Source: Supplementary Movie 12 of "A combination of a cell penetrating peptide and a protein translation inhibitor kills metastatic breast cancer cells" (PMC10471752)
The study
The authors apply NAF-1 44-67, a cell penetrating peptide derived from the human mitochondrial/ER membrane protein NAF-1 (CISD2), to cultured human breast epithelial cell lines, with or without cycloheximide (CHX), an inhibitor of protein synthesis. They compare how the lines respond, using the control line MCF-10A and the cancer lines MDA-MB-231 and MDA-MB-157.

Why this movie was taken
It is one of a set covering the three lines given peptide alone, CHX alone or both. Here MDA-MB-231 cells (a metastatic breast cancer line) are given 15 µM peptide plus 100 µM CHX, with propidium iodide (PI) in the medium. Grey is the transmitted-light (phase contrast) image; the red overlay is taken to be PI, a dye that enters cells whose plasma membrane is no longer intact and is used here to score cell death. Single panel, live imaging at 37 °C in a 96-well plate. The printed clock runs from 0:00:00 to 21:56:00 (read as h:min:s). Scale bar 100 µm.

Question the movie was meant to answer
Do MDA-MB-231 cells under the combined treatment change in shape, movement or PI signal over about 22 h, and if so when and in how many cells?

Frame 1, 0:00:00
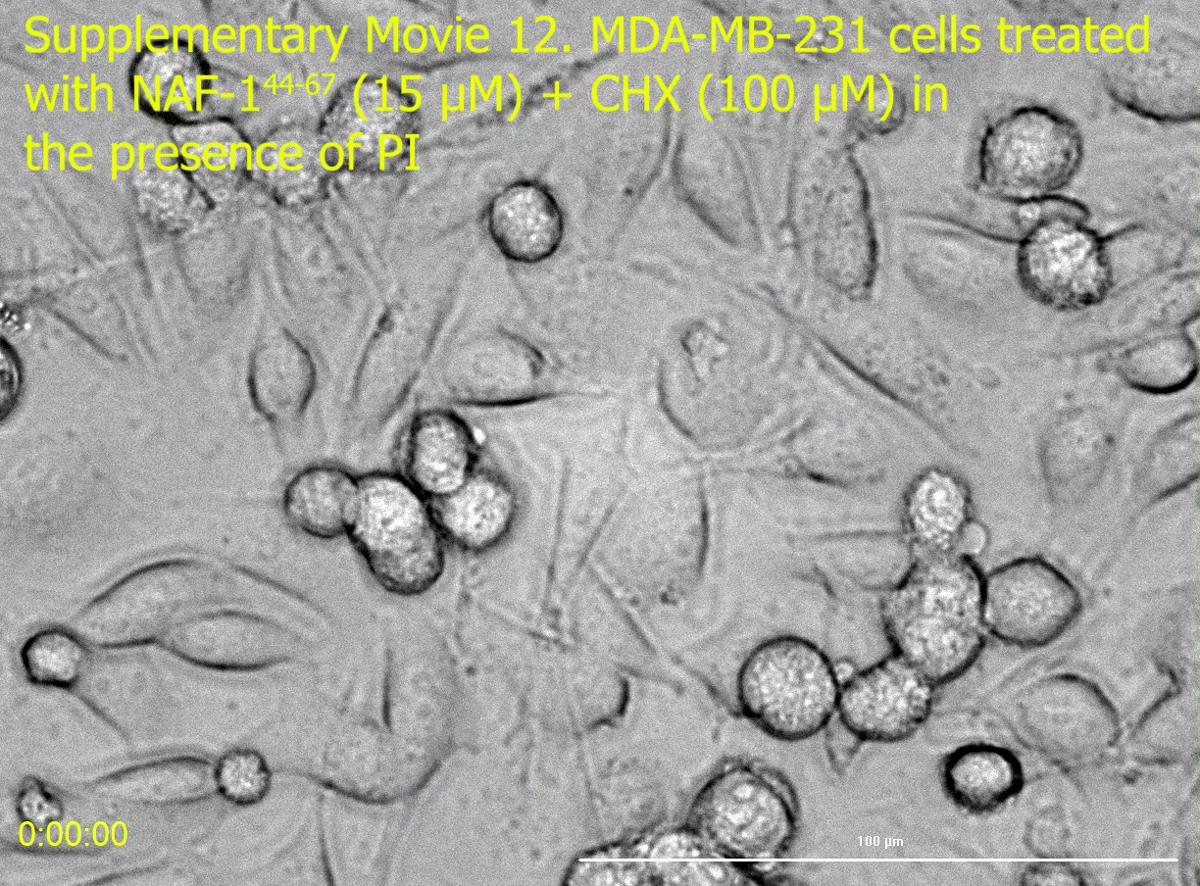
MDA-MB-231 cells are mesenchymal-like breast cancer cells that normally spread by actin-driven protrusion, hold the substrate through integrin adhesions, and round up to divide. NAF-1, an iron-sulfur protein of the outer mitochondrial and ER membranes, helps control iron, reactive oxygen and calcium, and many breast cancers make more of it. The peptide carries only a short stretch of NAF-1 and enters cells. CHX stalls ribosomes, so short-lived proteins, including survival factors such as MCL-1 and c-FLIP in other cells, are not replaced. The combination therefore tests whether peptide-induced damage needs new protein synthesis to kill, or whether blocking synthesis leaves cells less able to resist it.

At the start the plasma membranes appear to exclude PI, since no cell shows its signal. Many cells are well attached, flattened into spindles or broad sheets with long thin processes. Others are round and refractile, single or in clusters, with granular interiors; they have little adhesion to the substrate. Some may be in mitosis or loosely attached, but clustering makes division an unlikely explanation for all of them. A few carry small, clear blebs, so some stress may already be present, though one frame cannot tie it to the treatment.

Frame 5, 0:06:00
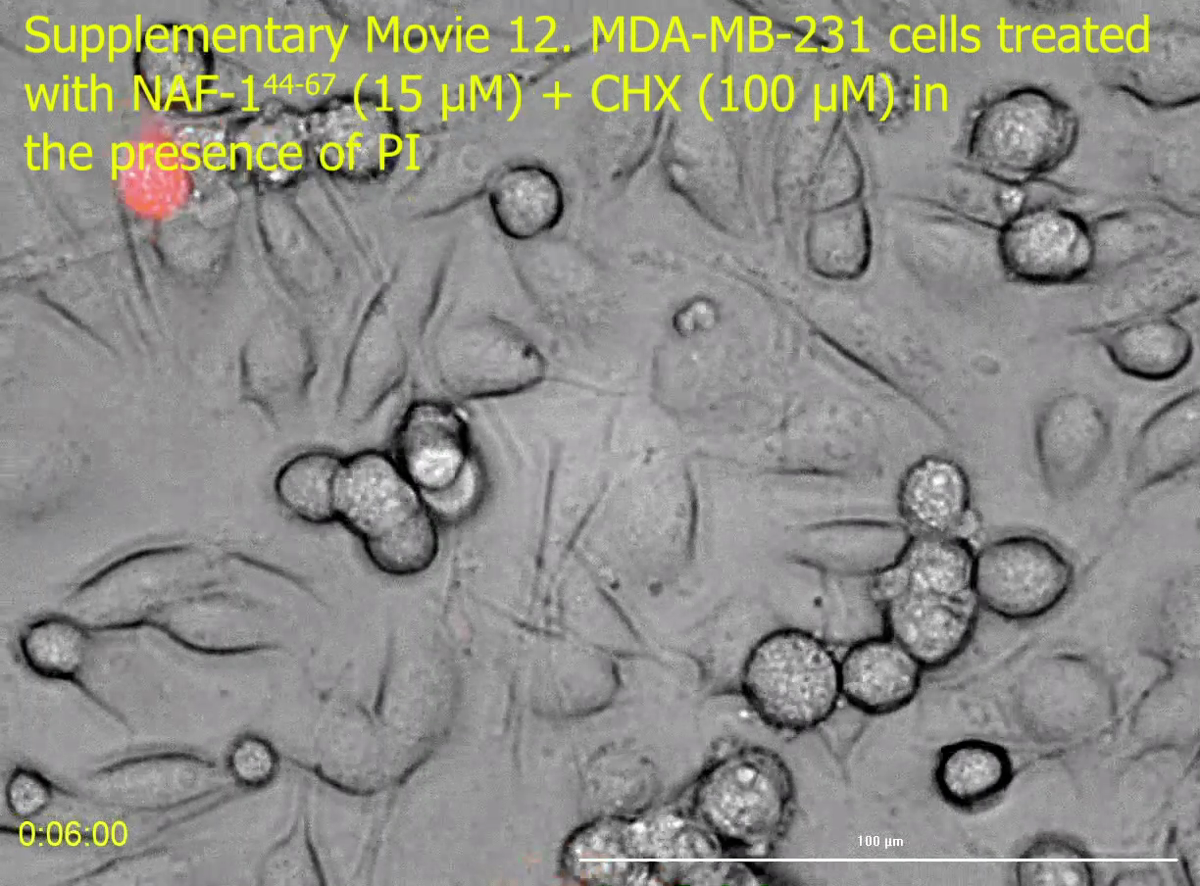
One cell in the granular, rounded cluster at the upper left has lost its plasma-membrane barrier. PI appears as a compact, nucleus-sized patch by 2 min, and by 6 min fills most of the rounded cell. PI brightens on binding DNA and RNA, so this sequence probably reflects early nuclear staining, then further dye binding and loss of internal compartments.

Six minutes is probably too short for CHX to deplete even unstable survival proteins. Direct membrane damage by the peptide could act this fast, but this cell was already round and granular, so it may have been dying before treatment.

The other cells still exclude PI, and the spread cells keep their processes, so death is not yet general. Cells in the rounded clusters shift against one another, and one in the central cluster increasingly overlaps its neighbour. This fits weak adhesion to the substrate, but handling or settling could also move them.

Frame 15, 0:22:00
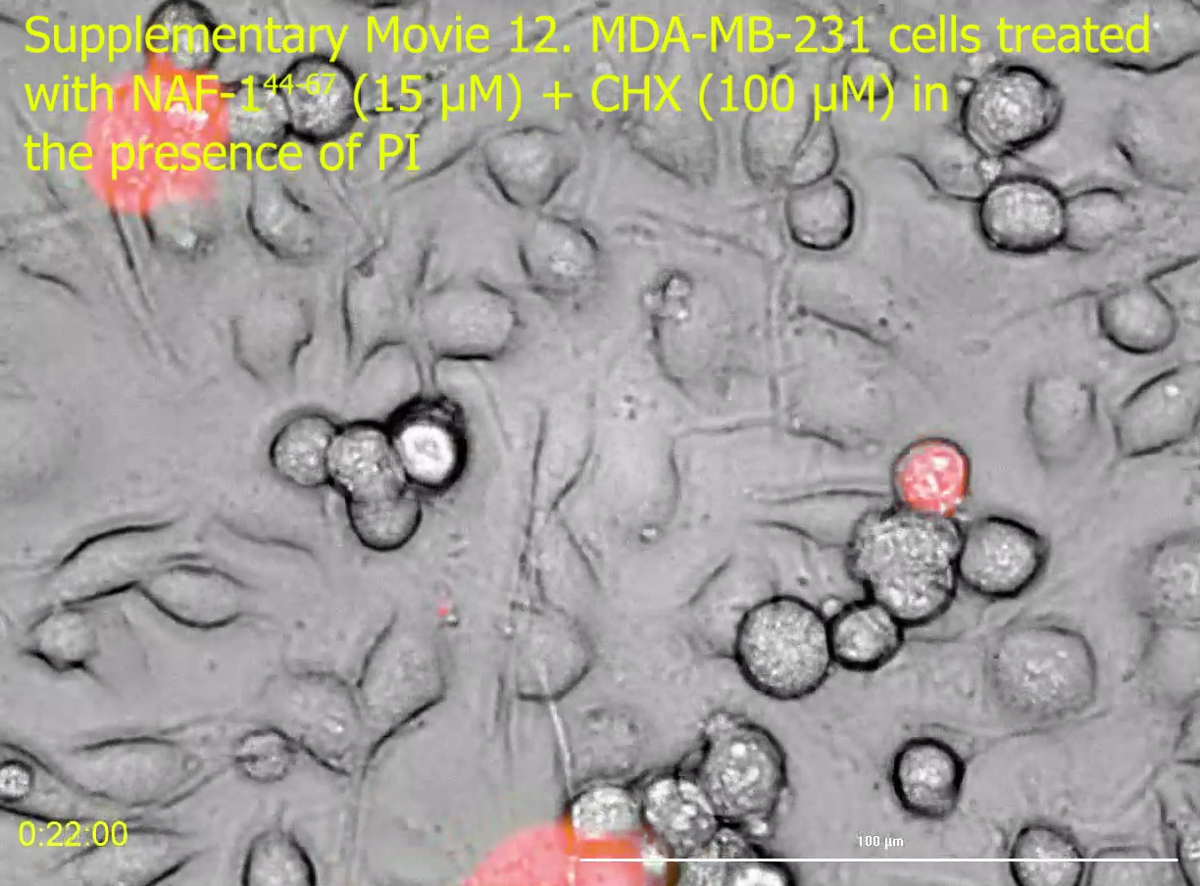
Membrane failure is spreading, but still only among the rounded, clustered cells. A second PI-positive site appears beside the bottom cluster by 10 min, and a third cell, the small round one at the end of the right-hand cluster, goes from a faint patch near its neighbour at 20 min to PI throughout at 22 min. That cell barely changes size, so its barrier fails abruptly, without obvious swelling. The upper-left and bottom signals instead become broad and smooth, probably from a ballooning, leaky membrane or released nucleic acid, although out-of-focus fluorescence could exaggerate them.

The neighbour touching the third cell develops a blebbed, frayed edge yet excludes PI, so its cortex is probably detaching from the membrane before the membrane leaks.

Elsewhere, a few rounded cells flatten, including the one at the left edge, so rounding does not always lead to death. Selective loss of poorly attached cells fits peptide sensitivity or prior damage; CHX's contribution cannot be separated here.

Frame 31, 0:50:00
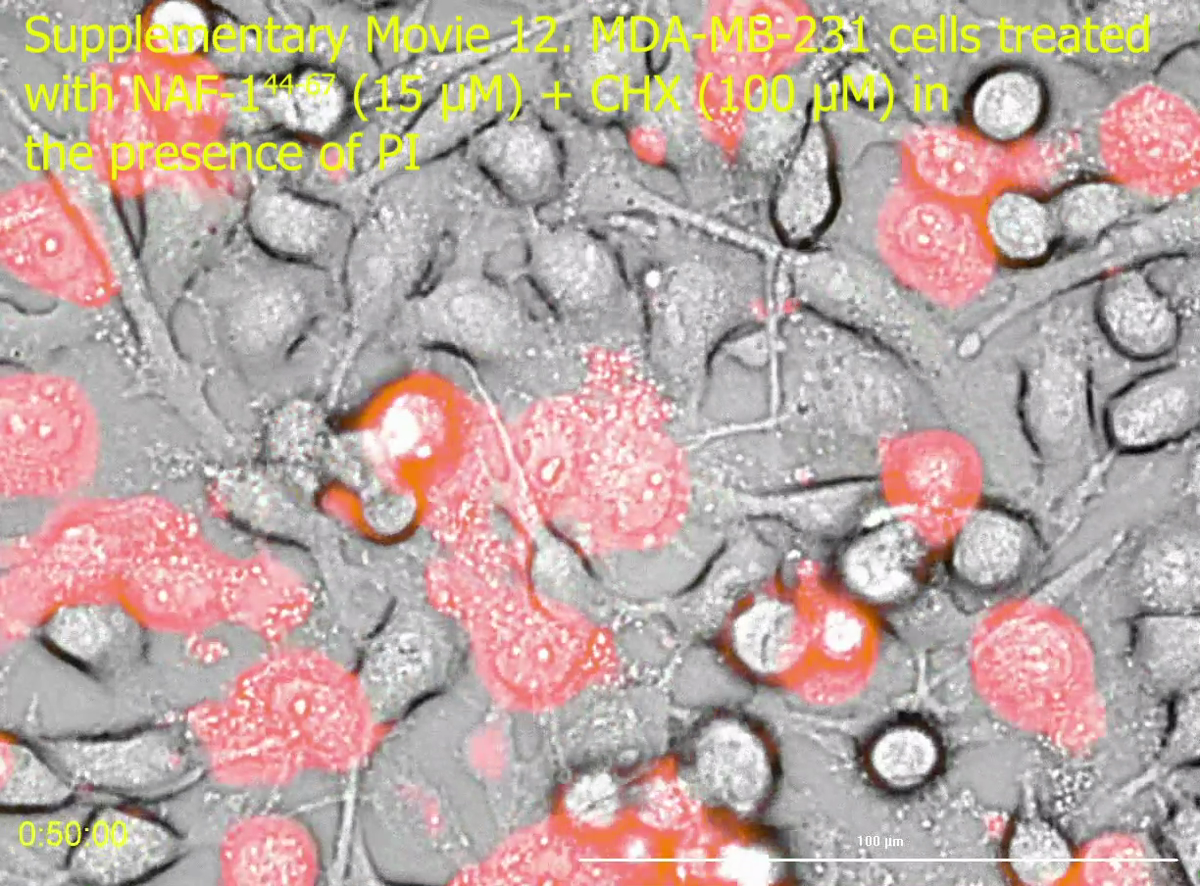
Membrane failure breaks out in a burst across the field and now reaches well-spread cells, so the earlier suggestion of selective loss among poorly attached cells no longer holds. PI covers about 1% of the field at 22 min, 5% at 32 min and 29% at 46 min. A flat cell above the bottom cluster shows PI over a nucleus-sized patch at 26 min and throughout by 32 min; by 50 min well over a dozen cells are positive, though many, including several round ones, still exclude the dye.

Two neighbouring spindle cells at the left reveal the order: each becomes granular and loses its crisp edge, then admits PI within about 4 min. Dying cells become broad, with visible nuclei and no obvious nuclear fragmentation. This looks more like lytic, necrosis-like death than classical apoptosis. The granularity may be swelling organelles, but the sharper granules and processes at 50 min partly reflect refocusing.

Peptide damage to membranes, mitochondria or ER, with calcium overload or iron-driven lipid oxidation, could explain this speed. In the companion movie of the same line given peptide alone, the first cell stains only between about 1:06 and 1:40, so CHX may bring the burst forward, but each condition is one field and the clock may not start at drug addition.

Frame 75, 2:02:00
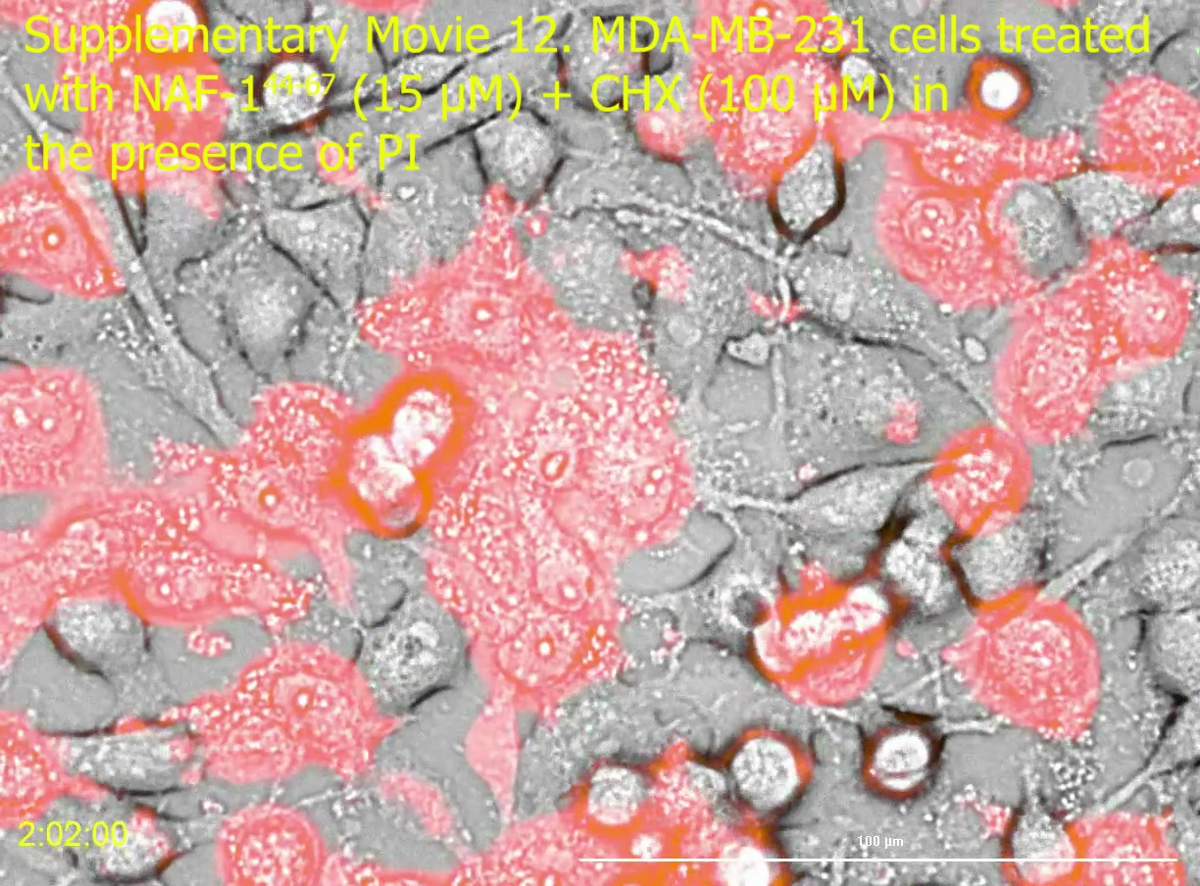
Membrane failure keeps recruiting spread and rounded cells, joining PI-positive cells into patches, but it is not synchronous: many neighbours still exclude PI at 2 h. Near the right edge, a sharply outlined rounded cell becomes positive by 1:00 with a smooth bulge, and is granular by 1:12. The adjoining oval cell admits PI only between 1:26 and 1:40, then broadens by 1:52, so at least part of the swelling follows permeabilization, probably as ions and water enter.

Most dead cells stay spread in place with intact nuclei and prominent nucleoli, which strengthens the lytic reading. One isolated round cell at the upper right instead shrinks, with PI signal in a rim around it while its refractile interior shows none. It cannot yet be called dead: the rim may be an early leak, stained material around it or glow from stained neighbours.

Deaths beside dead cells could mean spreading damage, as in ferroptosis elsewhere (PMC11947162), but crowding alone may explain this. Some PI-negative rounded cells lose their refractile edge, through re-spreading or early swelling. By now CHX could be depleting short-lived proteins, but its contribution remains unresolved.

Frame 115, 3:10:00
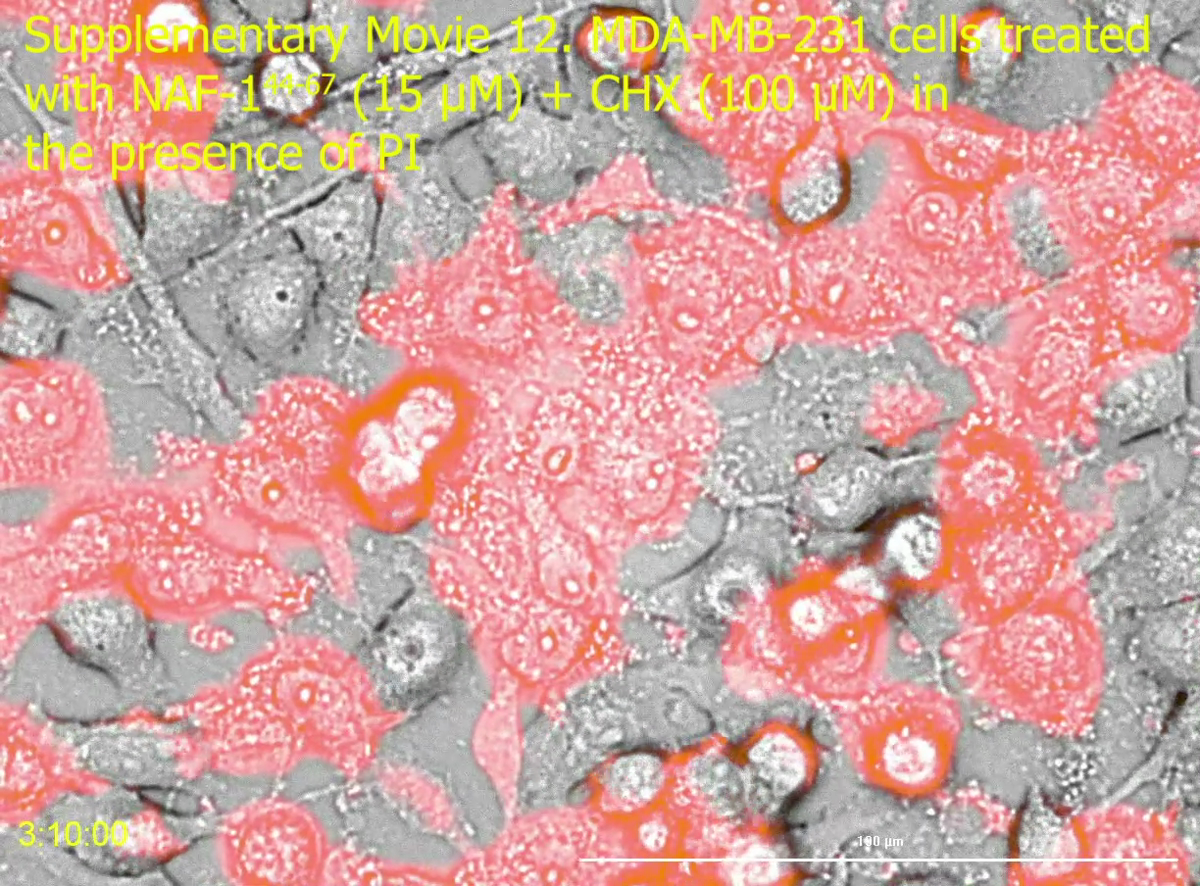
Membrane failure continues cell by cell, more slowly than in the burst before 0:50: PI spreads from 44% to 57% of the field, mostly between 2:12 and 2:46. Two broad, flat cells in the upper middle let PI in by 2:26, joining neighbouring dead patches. In the right-hand cluster, the rounded cell wedged between the small cell that died early and the dead flat cell below follows in the same window, first faintly, then strongly by 2:36. An isolated round cell lower down has only a thin PI rim until 2:36, but by 2:48 is positive and surrounded by a broad, stained skirt, probably swollen membrane or leaked cytoplasm. Even round cells can therefore die lytically.

A PI rim does not always announce death. The shrunken round cell at the upper right, rimmed at 2:02, loosens into a broader granular form by 3:10 without its interior filling, so the hint of a condensed death is withdrawn for now.

Some neighbours change shape without leaking: a spindle cell draws its body into an oval, and a granular cell beside it rounds up tightly, perhaps through actomyosin contraction or loss of adhesion. Several flat cells at the upper left survive, even near dead ones, so contact alone does not kill. Their resistance may reflect variable peptide uptake, membrane repair or antioxidant capacity.

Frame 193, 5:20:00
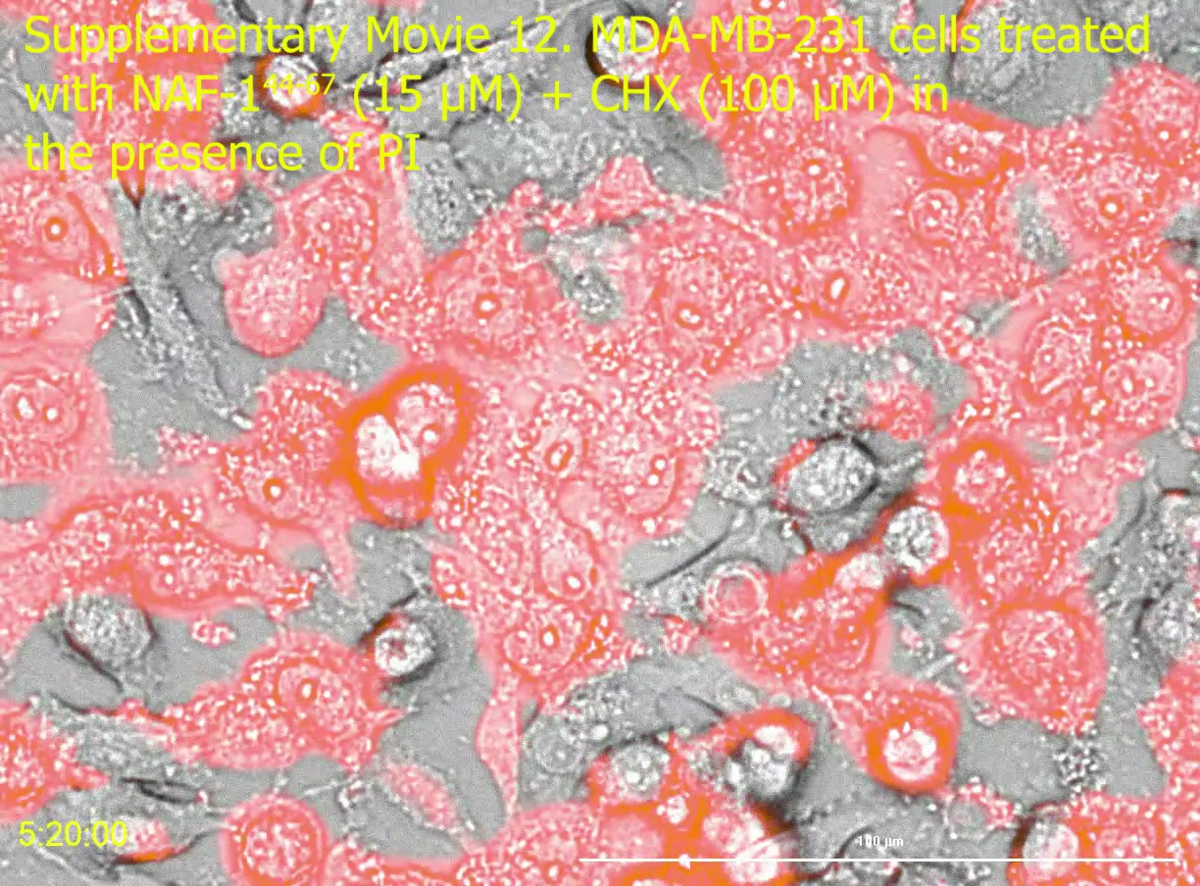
Membrane failure now reaches the flat cells at the upper left, so their survival at 3:10 was a delay in at least some of them, not lasting resistance. The triangular cell retracts first, shows PI by 4:36 and is stained throughout by 5:00. Its neighbour with the prominent nucleolus draws into a compact oval by 4:12, has a PI patch along one side at 5:00, and is fully stained and bulging smoothly by 5:20. The left-edge cell blebs by 4:36, then leaks and balloons.

These cells contract or bleb well before leaking, unlike the spindle cells that failed within minutes early on. Actomyosin contraction and weakening adhesion probably drive this. Blebbing hints at apoptotic signalling, which CHX could now favour by depleting survival proteins, but the swelling and lack of clear nuclear fragmentation still suggest a lytic end.

Elsewhere, two cells round up tightly without clear internal PI, and a thin spindle beside the dying cells still excludes it, so contraction does not immediately mean rupture.

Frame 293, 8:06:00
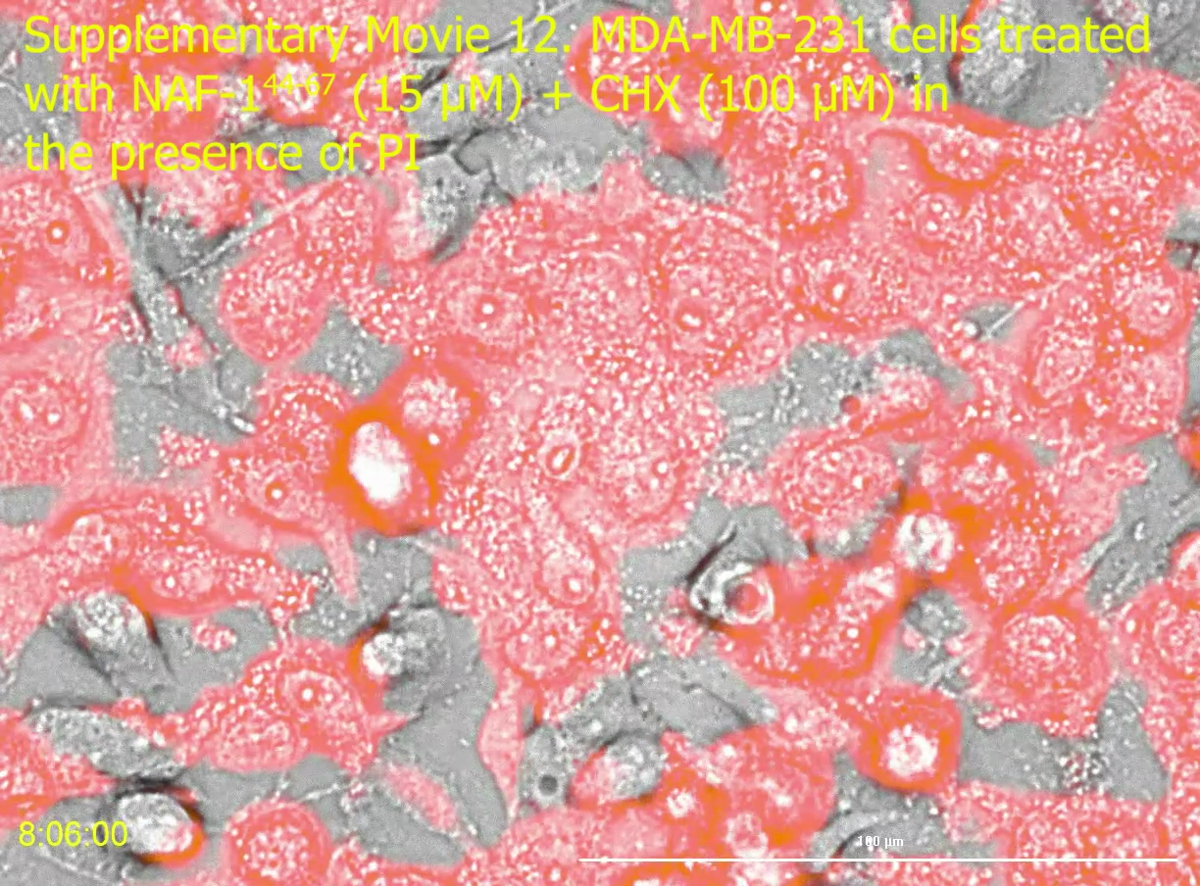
Membrane failure is now taking the contracted cells that were still holding out, so rounding was a stage before lysis for at least some of them. Beside the right-hand cluster, the oval cell that had drawn in from a spindle admits PI and broadens by 5:46. Its tightly rounded, granular neighbour stains more gradually and is clearly positive by 6:12, yet stays compact, so leakage and broadening do not always go together. The refractile cell in the bottom cluster begins to stain and loosen by 6:12, then is smooth and fully stained by 6:42. Loss of cortical tension and water entry probably drive collapse from compact to broad where it occurs. The granular cell in the upper middle excludes PI until 7:12 and stains by 7:40.

The few survivors are stressed. The small round cell left of the bottom cluster pushes out a broad bulge by 6:42 that still excludes PI at 8:06, so its membrane can bulge without leaking. A flat cell at the lower left has rounded up by 8:06. Hours of blocked synthesis may now limit membrane repair or survival proteins, but late peptide damage would look the same.

